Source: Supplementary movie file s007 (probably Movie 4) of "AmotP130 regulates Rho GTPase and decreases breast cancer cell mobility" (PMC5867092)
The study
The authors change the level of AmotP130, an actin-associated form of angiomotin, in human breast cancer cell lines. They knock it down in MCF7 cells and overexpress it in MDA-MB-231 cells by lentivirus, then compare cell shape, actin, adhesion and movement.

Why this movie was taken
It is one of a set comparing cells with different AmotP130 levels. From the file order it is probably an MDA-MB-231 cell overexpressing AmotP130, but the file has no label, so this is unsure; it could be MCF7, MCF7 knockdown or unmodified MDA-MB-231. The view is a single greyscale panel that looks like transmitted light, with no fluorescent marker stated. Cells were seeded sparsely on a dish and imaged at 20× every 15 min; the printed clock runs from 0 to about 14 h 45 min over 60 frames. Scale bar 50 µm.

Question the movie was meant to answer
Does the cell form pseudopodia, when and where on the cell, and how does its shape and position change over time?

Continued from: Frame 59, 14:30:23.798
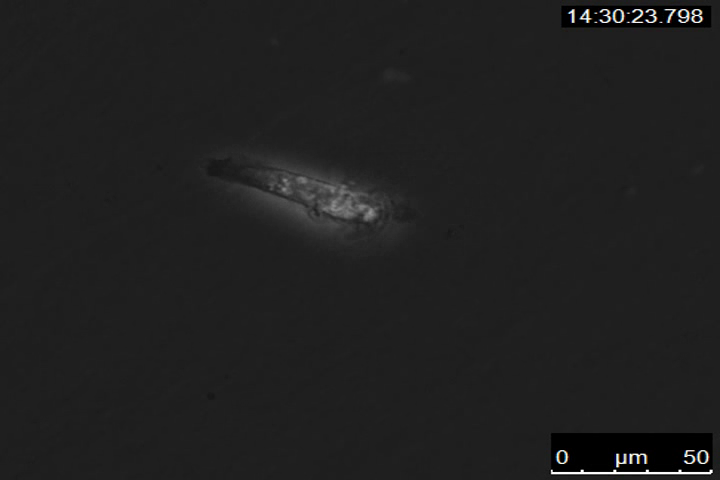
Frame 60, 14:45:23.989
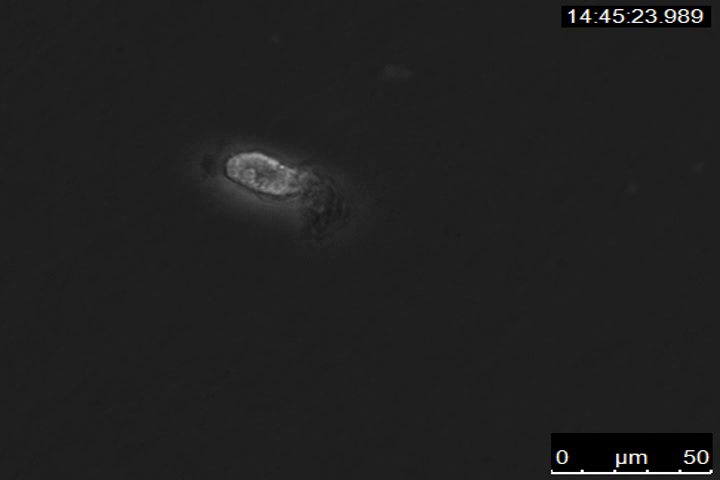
The cell has recoiled toward its tapered end, probably completing the rear release that began by 14 h 30. The granular body shortens into a brighter, smooth-edged oval of about 27 by 12 µm, and its centre shifts just under 20 µm that way while the dish mark moves only about 1 µm. The tapered foot stays almost in place but fades, with the body now just behind it. Stored tension and actomyosin contraction probably pulled the cytoplasm toward this remaining anchor once adhesion at the other end failed, so this is a jump of the body with no new protrusion ahead.

Behind the body trails a dark, folded mass about 20 µm across. It is probably membrane left slack by the shortening, or the long-lived flank structure swept to the rear. The stub and specks of the lost arm are barely visible, so they may have been pulled in or detached.

The cell thus ends nearly as compact as it began. It could respread, but rounding before division or death is not excluded, since recording stops here.

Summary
This isolated cell works as a mechanical balance. Actin-driven protrusion probably extends its ends, adhesions hold them, and contraction tenses the body between them; no label reports any of these. It began as a compact 20 by 13 µm oval. A one-sided lamella became a pseudopod by 1 h, and a second formed at the opposite end by 1 h 15 to 2 h. The second end dominated from 2 h 30, when a sheet about 30 µm across appeared there, but both ends recoiled by 5 h 30. One end then lost and regrew its foot in alternate frames while the body moved about 5 µm the other way by 6 h 30; after that the cell stalled. From 8 h 30 it stretched both ways, flattening its arms while granules stayed near the middle, from about 46 µm to 62 µm at 10 h 15 and 85 µm at 14 h 15. A brief cytoplasmic withdrawal at 12 h reversed. At 14 h 30 the arm opposite the taper collapsed, and by 14 h 45 the body had jumped just under 20 µm toward the remaining anchor, compact again.

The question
The movie answers partly. Pseudopodia clearly form: first at one end (1 h to 1 h 15), then also at the opposite end (by 2 h), with folds on one flank (clear at 7 h 45). The cell changes from an oval (0 h) through a spindle to a long two-ended strip (10 h 15), then back to a compact body with a trailing folded mass (14 h 45). Relative to the dish mark, its body shows little net movement through 10 h 15, then ends roughly 22 µm from its start, mostly through the final recoil, toward the end opposite its first pseudopod. In other work, Amot-p130 slowed wound closure by MDA-MB-231 cells (PMC6385204). The small net movement here would fit an overexpressing cell but does not test it: this is one unlabelled cell, and the paper's other three movies carry no condition labels either.

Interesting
1. The cell stretches slowly for hours, then collapses within one or two 15-minute intervals (14 h 15 to 14 h 45). This could be stick-slip movement limited by adhesion failure, though rounding before division or death is possible. A spindle cell in another of the paper's movies (s006) shortened from about 68 to under 50 µm and then stretched to nearly 90 µm within two hours, so such shortening can be reversible. I am moderately confident in the recoil, less in its cause. Faster, longer imaging with paxillin and myosin reporters, traction force microscopy and a death dye would test it.

2. One flank carries folds from about 3 h 45 to 14 h 15. Around 5 h they are replaced between frames, as active ruffles or blebs would be. Later the same strands and loops can be recognised for about an hour or more (10 h 45 to 11 h 45, 12 h 45 to about 14 h), which argues against ruffling. They may be a reserve of folded membrane or fibrous debris caught on the cell, like the mass that passed at 45 min. Confidence in the persistence is moderate to high, in the identity low. Membrane and F-actin labels in 3D would separate these.

3. The tapered arm lost most of its cytoplasm at 12 h and its foot drew back about 4 µm, yet it refilled by 12 h 15 and passed its old limit by 12 h 30. A partly held adhesion may preserve a site for regrowth. The refilling is well supported, the mechanism is a guess. Imaging adhesions through such events, or cutting the tip by laser, would test it.

